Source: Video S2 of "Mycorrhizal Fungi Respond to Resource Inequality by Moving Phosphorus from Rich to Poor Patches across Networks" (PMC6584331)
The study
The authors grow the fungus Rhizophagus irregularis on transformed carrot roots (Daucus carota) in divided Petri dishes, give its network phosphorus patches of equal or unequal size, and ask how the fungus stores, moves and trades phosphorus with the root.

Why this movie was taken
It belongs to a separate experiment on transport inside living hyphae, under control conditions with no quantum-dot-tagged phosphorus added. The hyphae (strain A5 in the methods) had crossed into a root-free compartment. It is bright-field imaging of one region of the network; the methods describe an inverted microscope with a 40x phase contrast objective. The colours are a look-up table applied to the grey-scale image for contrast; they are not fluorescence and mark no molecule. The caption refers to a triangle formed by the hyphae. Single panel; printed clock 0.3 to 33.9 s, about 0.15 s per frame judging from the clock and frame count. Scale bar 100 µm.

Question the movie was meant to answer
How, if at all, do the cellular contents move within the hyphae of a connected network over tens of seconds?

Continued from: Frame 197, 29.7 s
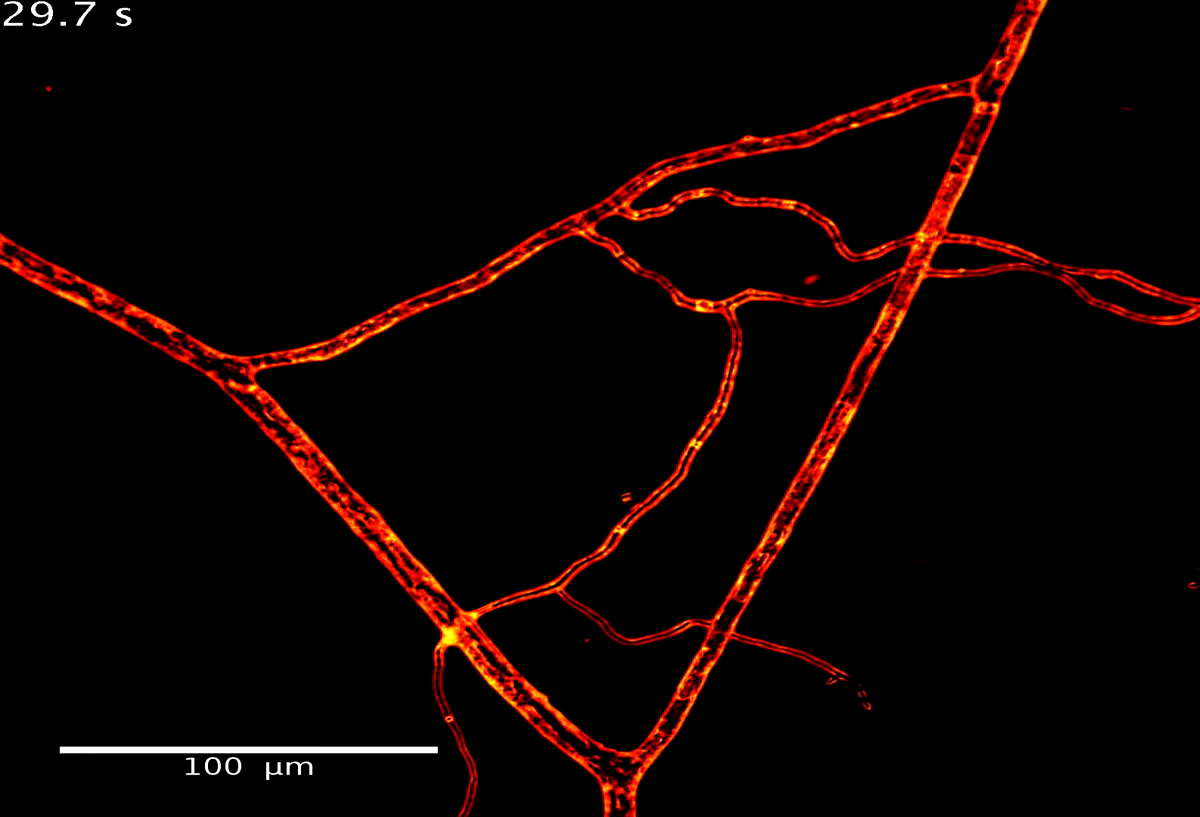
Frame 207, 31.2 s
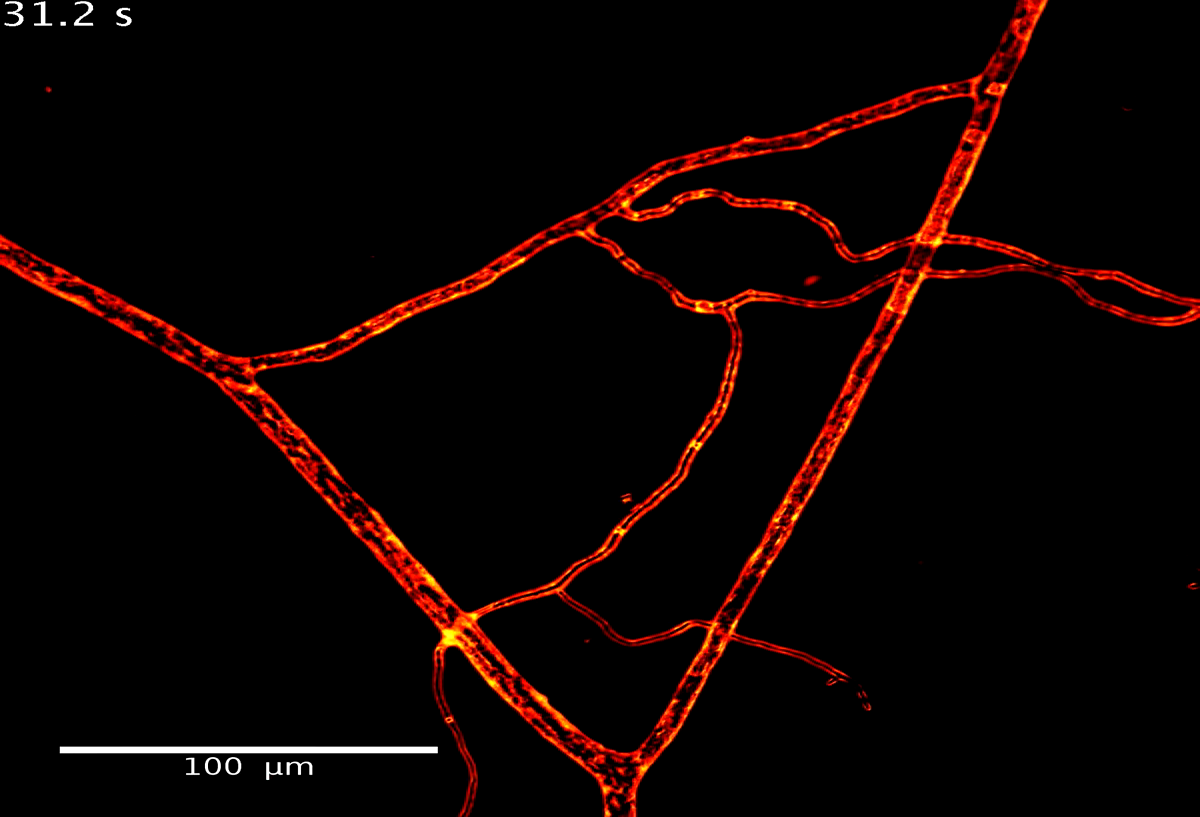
The right-hand hypha continues its third reversal at a declining pace, carrying cytoplasm away from the trunk. The bright body at the upper edge of the smooth gap moves about 5-6 µm into the bridge junction in 1.5 s, and the gap's lower edge follows by a similar amount or slightly more. The pace falls from about 6 to 3-4 µm/s. A smooth stretch has also replaced granules between the upper fine-branch crossings, as expected if contents from farther down are backing up the tube. Motors could reach this speed, but contents shifting in order along one tube still favour a weak reversed pressure difference.

The granular front in the bridge keeps advancing from the left junction toward the right-hand one at about 17 µm/s, against slow streaks that still move toward the left hypha at 3-5 µm/s. In the left hypha fast granules run toward the trunk at roughly 15-20 µm/s and reach the corner by about 31 s, which probably explains why the corner looks granular again. Slower granules in the same hypha continue away from the trunk. Beyond the upper left junction, fast material also comes inward along one side while slow granules drift outward. The supply for both fast streams therefore probably lies out there.

The body at the left fine-branch junction and the fine-branch inclusions stay put.

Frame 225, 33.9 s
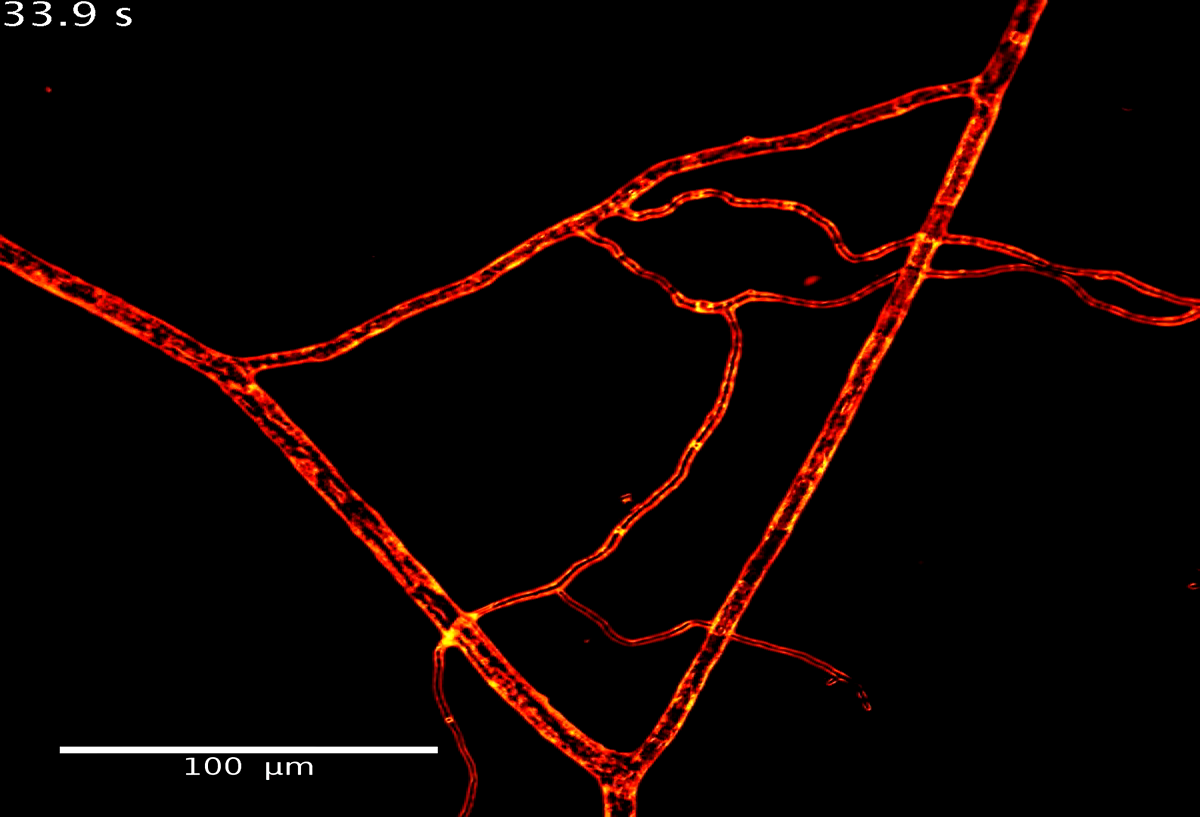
The right-hand hypha is still returning cytoplasm away from the trunk, and now sends it past the bridge junction into the network beyond the triangle. The bright body that sat in this junction at 31.2 s leaves into the hypha above, travelling about 15 µm in 2.7 s, roughly 5-6 µm/s. This body bypasses the bridge. Well over 100 µm closer to the trunk, the lower end of a granular block retreats by about 11-13 µm. Such similar shifts so far apart again favour a whole column pushed by pressure, although coordinated motors remain possible.

The bridge still carries two opposed streams. The granular front from the left junction has come about halfway along it, while slow streaks near the right-hand junction continue toward the left hypha at about 4 µm/s and a large body near the middle stalls between them. In the left hypha the slow stream away from the trunk, at about 4 µm/s, again dominates, with fast granules still passing toward the trunk. The fine branches keep their distinct inclusions.

Over 34 s, then, the right-hand column ran both ways, with three reversals. The left hypha and bridge sent a stream away from the trunk and toward the upper left junction through nearly all of it, and both gained a fast counter-stream from about 28 s. Some changes, at 9.3 and 28 s, were shared between sides; others stayed local. Whether this yields net delivery, or what switches it, this movie cannot show.

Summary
In this mycelium, connected hyphae serve as shared pipes for cytoplasm and organelles. The right-hand hypha carried granular blocks and smooth stretches, probably vacuoles or organelle-poor cytoplasm, toward the lower corner at about 10-16 µm/s from 0.3 to 8.5 s. It surged to nearly 20 µm/s at 9.1 s, then stopped within about 0.3 s. It crept back at 1-2 µm/s, ran away from the trunk at up to 14 µm/s by 14.3 s, and continued at 2-6 µm/s to 20 s. From about 20.2 s it ran toward the trunk again, peaking at 20-24 µm/s near 23 s and fading by 27.5 s. From about 27.7 s it returned away from the trunk, first at about 10 and then at 3-6 µm/s.

The bridge ran toward the left hypha throughout, at 7-8 µm/s early, about 25 µm/s in the 9 s surge and usually 3-6 µm/s later, though its far half stalled and slipped back near 14-15 s. The left hypha carried granules away from the trunk throughout, at about 6 µm/s falling to 2-4 µm/s. From about 28 s fast counter-streams entered both from the upper left junction, at about 17 µm/s in the bridge, without ending the slow streams. The right-hand stream at first turned largely into the left hypha, while the trunk itself flowed upward; in the second run it went down the trunk.

Distant parts of the right-hand column changed speed almost identically, so pressure differences probably drove it, with slower motor transport alongside; neither force was measured. Distinct fine-branch inclusions stayed put.

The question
The movie answers it in large part. Contents move directionally and in bulk, reverse within seconds, and run both ways at once in the same tube. Frames from 0.3 to 9.2 s show circulation through the triangle, 9.2-9.6 s the abrupt stop, 9.6-14.7 s the first reversal of the right-hand column, 20-23 s the second and 27.5-33.9 s the third together with two-way traffic in the bridge and left hypha. Movement is not uniform across the network: the right-hand column swings while the slow streams beside it hold their direction. Reversals and antiparallel streams are also known from other networks of this species (PMC11882455). The movie does not show the driving force, the identity of the cargo, the direction of the root, or long-term net delivery. A slight dimming of static walls at 9.2-9.4 s means a disturbance of the dish cannot be excluded as the cause of the stop.

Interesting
1. Two kinds of transport share a tube. A fast column swings between about +24 and -14 µm/s, while small granules in its smooth stretches creep at 1-3 µm/s against it and bridge streaks hold 3-6 µm/s. I am sure of the opposed movements, less that they mean pressure in the core and motors at the edge. Cytoskeletal inhibitors should abolish only the slow streams if so.

2. Fine branches keep distinct inclusions beside the surge; only a few faint ones creep at about 0.3-0.4 µm/s. With the same pressure gradient, simple laminar flow in 3 µm tubes would be about five times slower than in the 6-7 µm hypha, yet still roughly 3 µm/s, so resistance alone may not suffice. Unfused crossings, plugs or anchored inclusions are alternatives; I am unsure which. Focal stacks and photoactivated dye could separate them.

3. The junctions reroute flow. Between 6.3 and 8.2 s the bridge sped up as the right-hand hypha slowed under a steady supply, and the lower corner fed first the left hypha and later the trunk. I am confident of the directions, less of the cause. Tracking every junction during local osmotic shifts would test whether distant pressure sources steer these choices.

